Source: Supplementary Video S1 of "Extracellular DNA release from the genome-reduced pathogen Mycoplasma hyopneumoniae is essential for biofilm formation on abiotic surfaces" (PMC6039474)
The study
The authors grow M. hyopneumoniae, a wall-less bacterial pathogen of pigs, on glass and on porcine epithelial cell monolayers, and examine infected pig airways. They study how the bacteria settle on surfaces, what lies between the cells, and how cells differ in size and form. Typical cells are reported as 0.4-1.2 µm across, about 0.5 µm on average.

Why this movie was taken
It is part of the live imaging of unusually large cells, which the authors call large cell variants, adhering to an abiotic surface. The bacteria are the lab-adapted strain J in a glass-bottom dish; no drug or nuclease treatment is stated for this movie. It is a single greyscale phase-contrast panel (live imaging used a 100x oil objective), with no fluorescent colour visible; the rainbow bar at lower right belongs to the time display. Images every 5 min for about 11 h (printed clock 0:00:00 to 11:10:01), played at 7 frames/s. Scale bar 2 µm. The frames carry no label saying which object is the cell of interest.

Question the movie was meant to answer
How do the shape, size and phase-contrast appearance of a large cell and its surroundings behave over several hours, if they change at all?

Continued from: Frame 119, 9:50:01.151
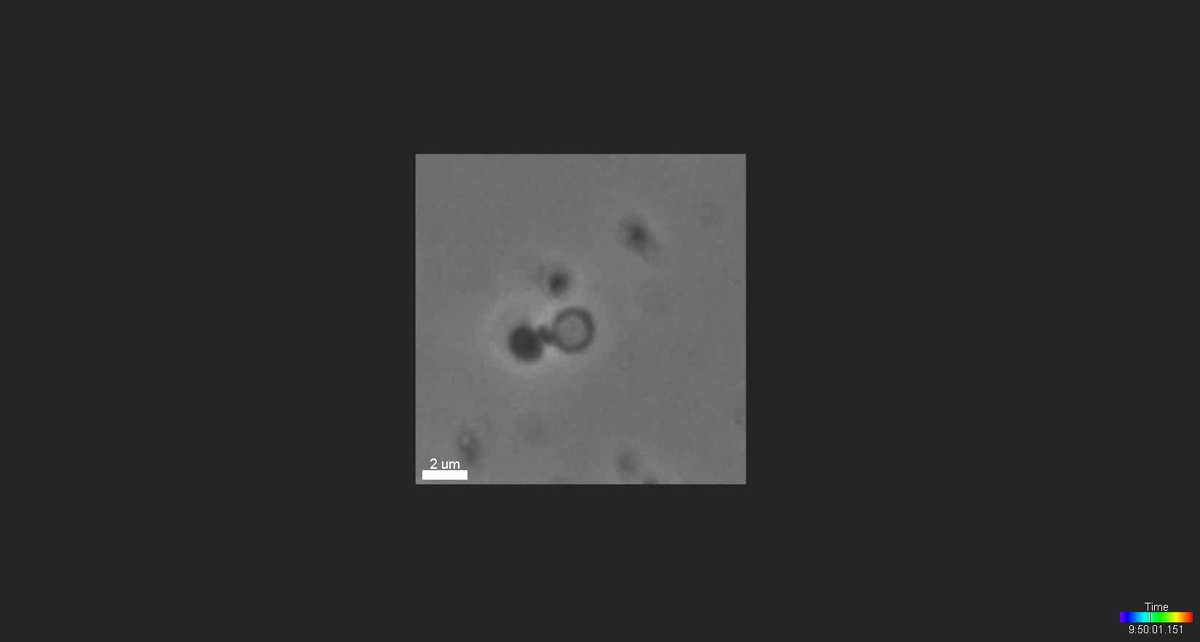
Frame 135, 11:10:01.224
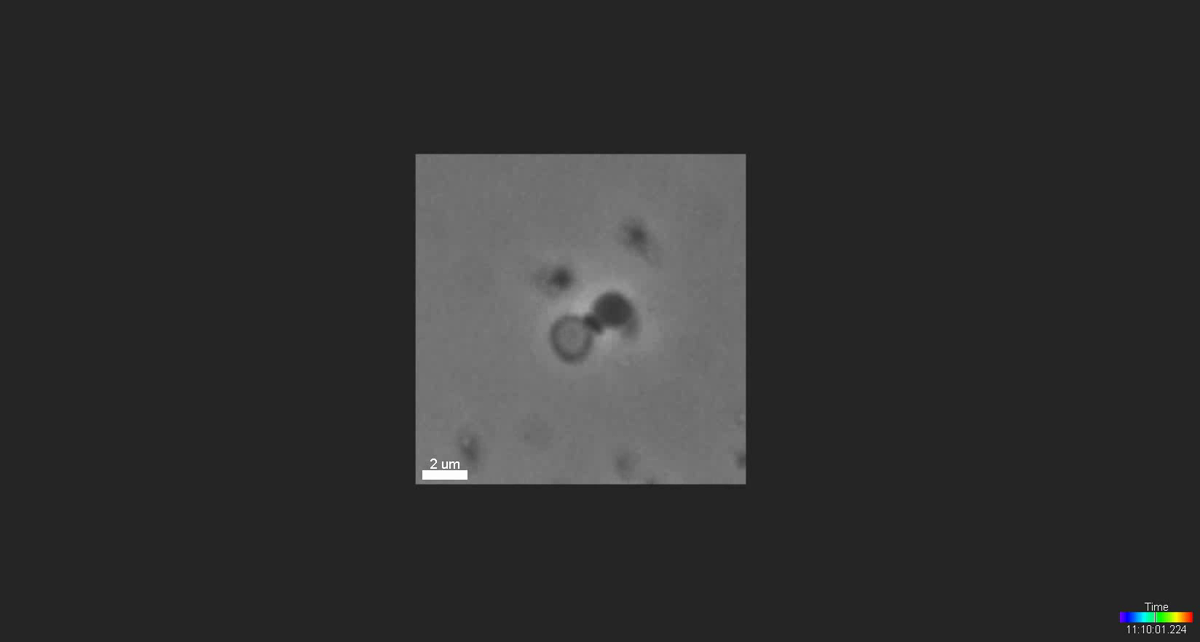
The damaged large unit persists as a closed ghost to the end of the movie, neither bursting nor refilling. Two hours after the ring became clear at 9:05, it keeps a dark rim around an interior as pale as the medium and is still about 2 to 2.1 µm across, slightly oval by 11:10. Such durability fits a membrane that lost most of its cytoplasm through a limited leak and then held or resealed. A large vacuole is not excluded, since phase contrast cannot test viability.

The small knob and outer unit stay dense throughout, so the damage has not visibly spread, again favouring separate cells or sealed-off compartments. Projections from the outer unit at 10:05 and 10:30, and a paler tail from 10:35 to 11:10, suggest that the missing end unit was stacked against it. The dense part's total density also returns to its 9:30 level, making loss unlikely. Fresh budding could look similar.

The chain swings around most of a circle about the ring without parting, from 10:30 on often flipping by 120° or more between images, so attachment and linkage outlast the loss of contents. No further separation or clear growth occurs.

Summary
Mycoplasma hyopneumoniae has no cell wall, so its membrane, internal scaffolding, water balance and contacts set its shape. A large, dense body about 1.75 µm wide appeared at 0:40, probably settling from the medium, and stayed on the glass as aggregates passed. It folded and became smooth again by 1:35, then constricted into two equal lobes by 2:25, three linked units by 4:00 and four by 7:05. Its dense area about doubled, from 2.5 µm² at 2:30 to 5.5 µm² at 8:30, and its length rose from about 2.6 to 4.8 µm. The largest unit widened from about 1.3 to 1.85 µm at steady density, so growth with beading is more likely than mere unfolding of a cluster. That unit repeatedly put out and lost small projections. By 8:35 the chain, held in one direction since about 5:10, had swung free and left a small body behind. Between 8:40 and 8:45 the largest unit abruptly lost most of its density while swelling, and from 9:05 it was a pale ring, probably a leaky cell or one with a large vacuole. It was still closed and anchored at 11:10, linked to a dense neighbour.

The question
The large body changes in all three respects. Its shape goes from round (0:40) through notched (1:15 to 1:30), round (1:35), two-lobed (2:25) and three units (4:00) to four (7:05). Its size is nearly flat between 4:00 and 5:15, then increases clearly until about 8:30; a nearby tapered body measured the same way does not enlarge. Its appearance is evenly dark until 8:40; the pallor at 5:20 recovered by 5:30 and was probably glare, shape or focus. The change from dark body to ghost takes its largest step within five minutes and does not reverse. Around it, aggregates come and go (3:10, 5:25, 9:40), and a small body is left behind (8:35). The smaller pair becomes a branched cluster of about four knobs by 9:15, then vanishes between 9:30 and 9:40 as an aggregate passes. The early sequence favours one large cell that divides unevenly and blebs, but phase contrast cannot prove shared ancestry, cytoplasmic continuity or death of the ring.

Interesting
First, one unit becomes ghost-like while its linked neighbours stay dense for two hours. This suggests separate cells or sealed compartments; I am moderately confident. Another movie from the same paper also shows a large cell paling abruptly beside dense neighbours, but that ghost later crumples. In Listeria L-forms, linked beads can share cytoplasm [PMC5123018], so the seal here would be a real difference. Photobleaching a cytoplasmic reporter would test continuity, while membrane dye with a dead-cell DNA stain would distinguish a leak from a vacuole.

Second, the chain swings freely until about 5:10, is nearly still for over three hours, and swings again once a small body is left behind. This suggests a second surface contact at its outer end that held until the end parted. Why it parted, and what tethers the ring (adhesin, extracellular DNA or membrane), are guesses. Nuclease or protease treatment, pulling with optical tweezers and electron microscopy of the same cell could identify the tether.

Third, the chain gains units while it grows. In other wall-less bacteria, excess membrane drives blebbing and tubulation without the division protein FtsZ [PMC4244569], and Mycoplasma genitalium can grow without FtsZ [PMC8475190]. A similar tension-driven beading is possible here, but this movie shows no molecule, and my confidence is low to moderate. Three-dimensional membrane imaging, DNA and FtsZ labelling, and controlled osmotic shifts would test it.

